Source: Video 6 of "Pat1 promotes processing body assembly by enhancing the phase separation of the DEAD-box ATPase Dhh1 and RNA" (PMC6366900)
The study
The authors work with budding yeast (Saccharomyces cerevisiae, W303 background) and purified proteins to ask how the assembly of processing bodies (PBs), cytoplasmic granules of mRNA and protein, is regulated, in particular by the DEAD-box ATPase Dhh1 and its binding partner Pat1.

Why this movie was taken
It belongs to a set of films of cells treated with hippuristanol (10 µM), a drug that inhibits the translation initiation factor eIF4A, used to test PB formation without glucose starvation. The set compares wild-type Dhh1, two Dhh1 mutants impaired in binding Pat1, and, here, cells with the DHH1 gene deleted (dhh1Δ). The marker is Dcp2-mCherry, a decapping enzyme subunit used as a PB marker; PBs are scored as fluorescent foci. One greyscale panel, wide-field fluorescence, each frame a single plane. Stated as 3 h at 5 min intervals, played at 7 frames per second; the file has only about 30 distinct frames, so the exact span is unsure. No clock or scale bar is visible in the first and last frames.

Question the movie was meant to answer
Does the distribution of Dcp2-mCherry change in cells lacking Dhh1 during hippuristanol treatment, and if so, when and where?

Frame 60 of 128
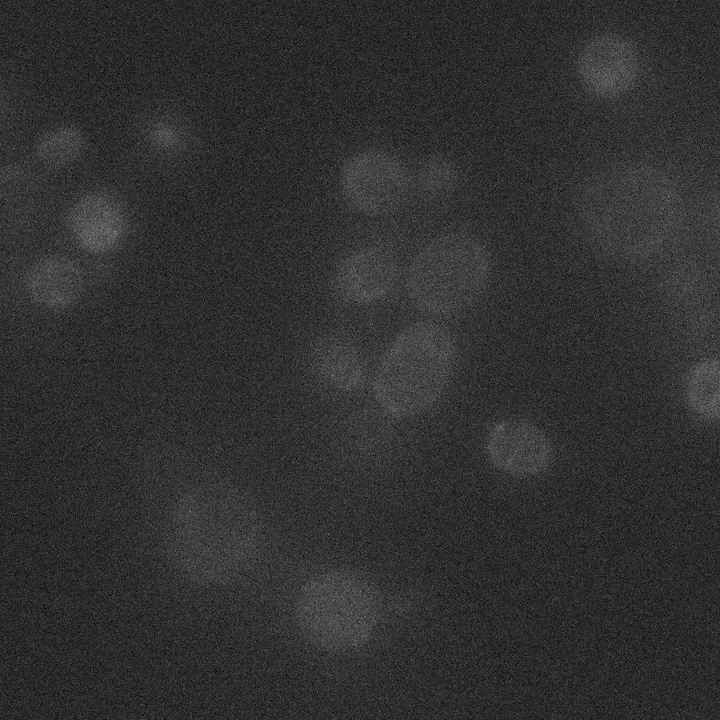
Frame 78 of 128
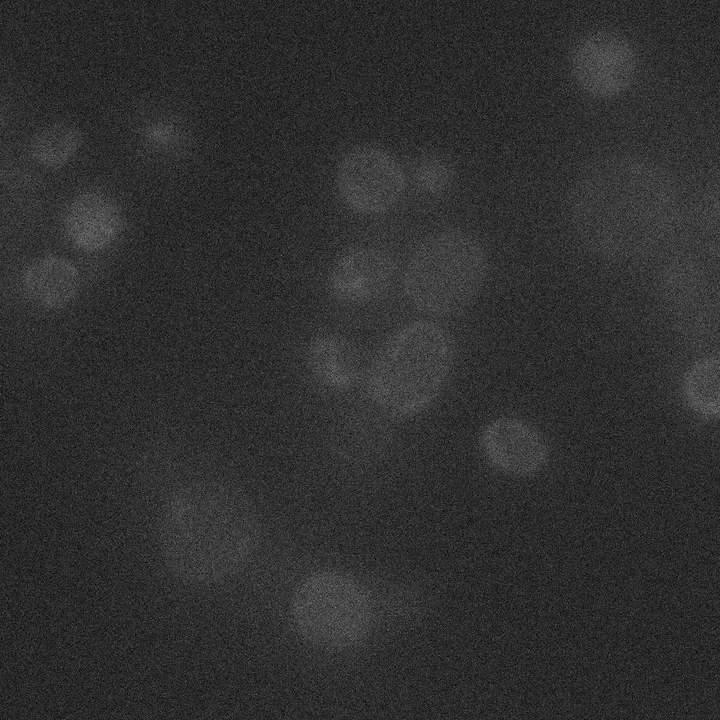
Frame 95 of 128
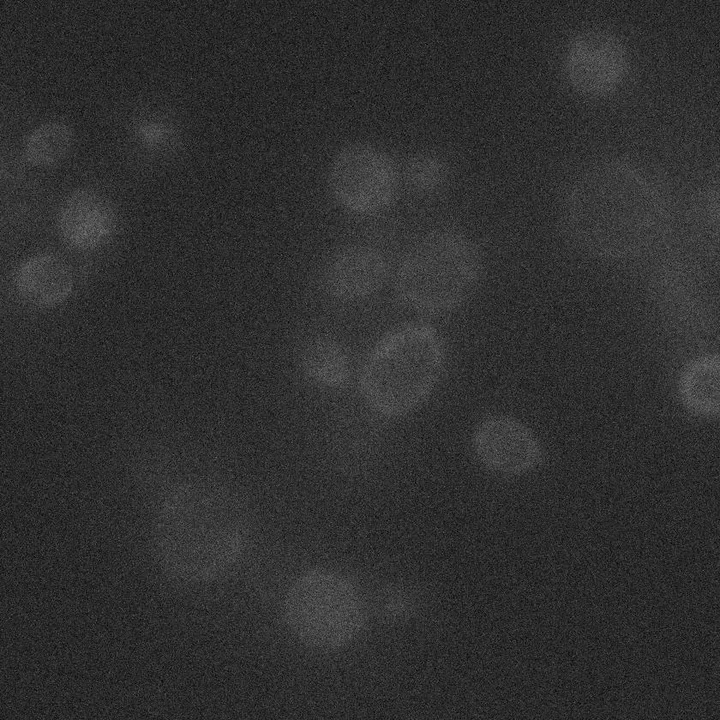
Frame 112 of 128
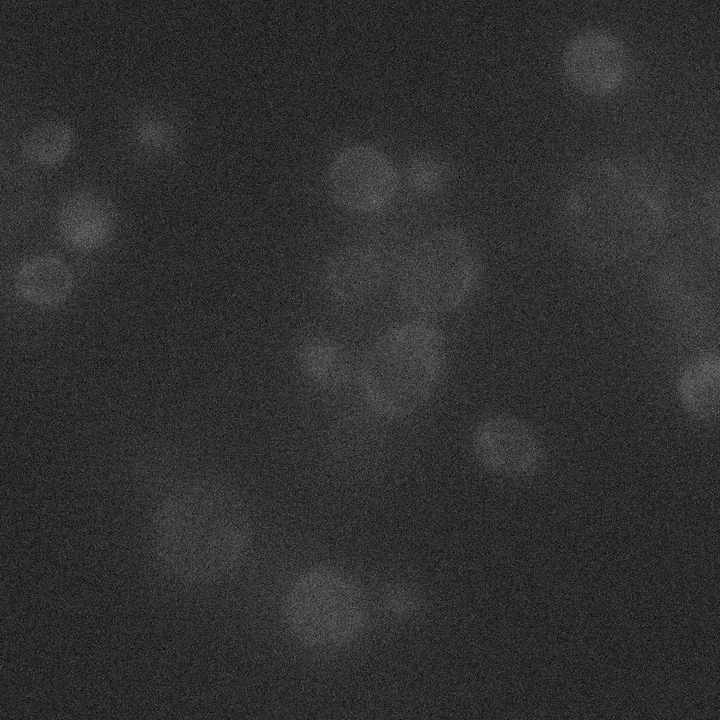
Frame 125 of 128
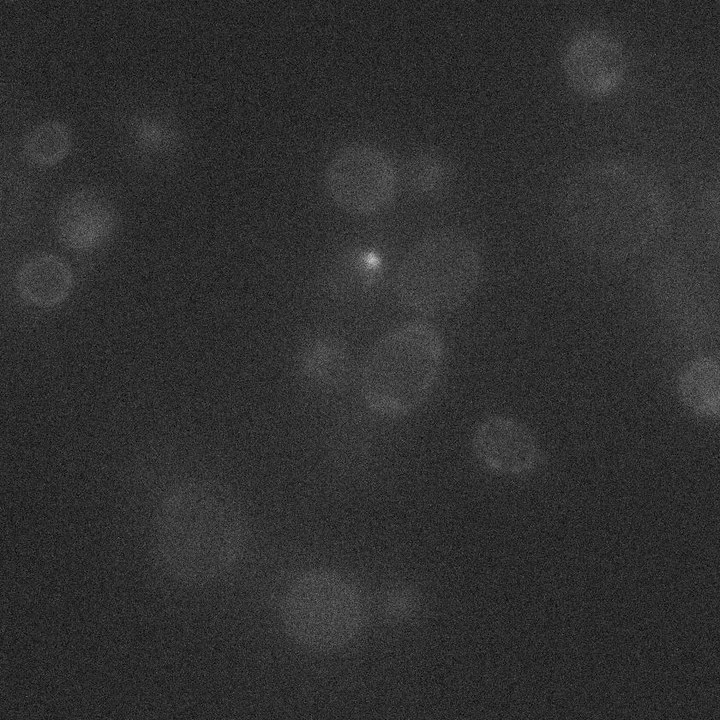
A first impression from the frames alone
Intense compact Dcp2 focus at the end of the film in a cell lacking Dhh1. Seen: this cell has only a soft brightening in frame 121. By frame 125 it carries the brightest compact spot of the film, with a halo, while all neighbours stay diffuse. Known: Dhh1 promotes PB assembly, and Edc3, Lsm4 and Pat1 can contribute contacts. Inference: a Dhh1-independent Dcp2 assembly can become large, but rarely and late. The visible cytoplasm lost far less light than the spot gained, so the assembly probably formed at least partly out of plane and then moved in. An aggregate, an autofluorescent particle or a spot in an overlying cell could look similar.

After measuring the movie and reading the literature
Rare bright Dcp2 spot in one Dhh1-less cell
In 1 of 17 yeast cells or buds lacking Dhh1, a real bright clump of the decapping enzyme Dcp2 appears in the last exposure of the film, which fits the low but non-zero clump count the authors already plot.

What is missing comes first: one exposure, one fluorescence channel and one focal plane cannot show that this spot is a processing body, that it depends on the drug, or that it lasts. Those tests need new experiments.

Processing bodies gather decapping enzyme and mRNA. Yeast without Dhh1 is described as failing to form them when hippuristanol blocks translation initiation. The first reader noticed a bright Dcp2 spot at the end of the dhh1Δ film.

The spot is real. The film has 30 distinct exposures and the spot is only in the last. It stands 34.5 robust SD above the filtered background, against 16.5 for the next peak in the film and 6.2 for the strongest noise peak of opposite sign. It is smooth, unsaturated and has a halo. It occurs in 1 of 17 cells, buds or defocused objects. The visible cytoplasm lost only about 700 units while the spot region gained about 20,000, so the light came from elsewhere, probably out of plane.

The cell was not blank beforehand. It had a clear focus around frames 90-94, gone by frame 95, and a second cell had one at frames 103-107. Fainter dots at frames 82 and 86 do not exceed the texture of another cell, so I do not count them. Three clear events in two cells do not demonstrate a late rise.

Sudden arrival is not unusual in single-plane films. Only 130 of 395 wild-type foci and 18 of 58 in the S292DN294D film had a predecessor nearby, although in the R295D film 27 of 39 did. The spot's contrast is also near the typical value in the related films, with the caveat of different display scaling, so 'large' is not established.

The best reading is a rare residual Dcp2 body formed without Dhh1. An aggregate, an autofluorescent particle or a spot in an overlying cell remains possible, more so because the spot is wider than the earlier foci.

The source paper contains the ordinary version. The film's title says dhh1Δ cells do not form bodies and the stills show none, but Fig. 3D plots about 0.05 per cell at three hours, nearly as at time zero. One in 17 is 0.06. Fig. 3B shows about 0.2 Dcp2 foci per starved dhh1Δ cell, and Fig. 1B about 0.13 bodies per cell, by both Edc3 and Dcp2, when Pat1 is overexpressed. Earlier work from the group says other decay factors contribute.

So this is a correct observation of a single event that the plotted rate already covers. Its use is as a reminder that here 'do not form' means 'rarely form'.

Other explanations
(1) Autofluorescent or drug particle, or a spot in an overlying or out-of-plane cell, about 0.13. For: single channel, broad halo, no z-stack; W303 strains are ade2-1 and ade2 pigment can fluoresce (established knowledge, usually diffuse in the vacuole). Against: it lies within the outline of a cell that had an earlier focus. (2) Dcp2 aggregate or focus in a sick cell, about 0.12. For: 2 of the 3 clear events are in one cell. Against: the earlier focus disappeared within one exposure, though moving out of plane would look the same. (3) A specifically late, hippuristanol-induced Dhh1-independent assembly, about 0.03. Against: the plotted dhh1Δ curve is nearly flat, about 0.04 at time 0 and 0.05 at 180 min. (4) Camera, codec or splice artefact, about 0.02. Against: many pixels wide with a smooth profile and halo, and the frame change (11.1) equals the other transitions. With the favoured reading these sum to 1; the file cannot separate them further.

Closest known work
Nearest: PMC6366900 (source, opened): same genotype, tag and drug; already plots the residual focus rate. Left as new: only that one such focus is bright and falls in the last exposure, a single event. PMC5096884 (Mugler 2016, passages opened): same group, glucose starvation, Dhh1 mutants defective in ATP or RNA binding; states that other decay factors contribute to PB formation in vivo; no hippuristanol dhh1Δ film in the passages read. PMC4632068 (Ydj1, passages opened): nothing on this. PMC8910029 (Nst1, searched inside for dhh1Δ terms, no match). PMC9266425, PMC5087693 and PMC12646578 (Nst1; Edc3 and Lsm4; Edc3 and Scd6) seen only in search results: leads, not tests.

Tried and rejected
My earlier draft called the frame 82 and 86 dots foci and spoke of flickering with five or so detections; the per-cell count puts them within texture, so that is withdrawn. The 'smallLow' trace in a check was misplaced and is void; a check uses a corrected position. Automatic segmentation merged cells, hence hand-marked cells. A first GFP co-localisation test was too lax and was discarded. With a null from random cell positions, 226/244 late foci were GFP-positive in wild type, 30/51 in video 4 and 28/35 in video 5; GFP-negative foci cannot be called Dhh1-free because foci may move between channel exposures. Video 2's zero count is weak, as its red panel is shown near saturation. A late rise in this film was looked for: above 9 SD, the bright-spot cell has 0 exposures in the first half and 4 in the second, but the right cell has 4 and 2 and the fuzzy object 7 and 1, so no general late rise is shown.

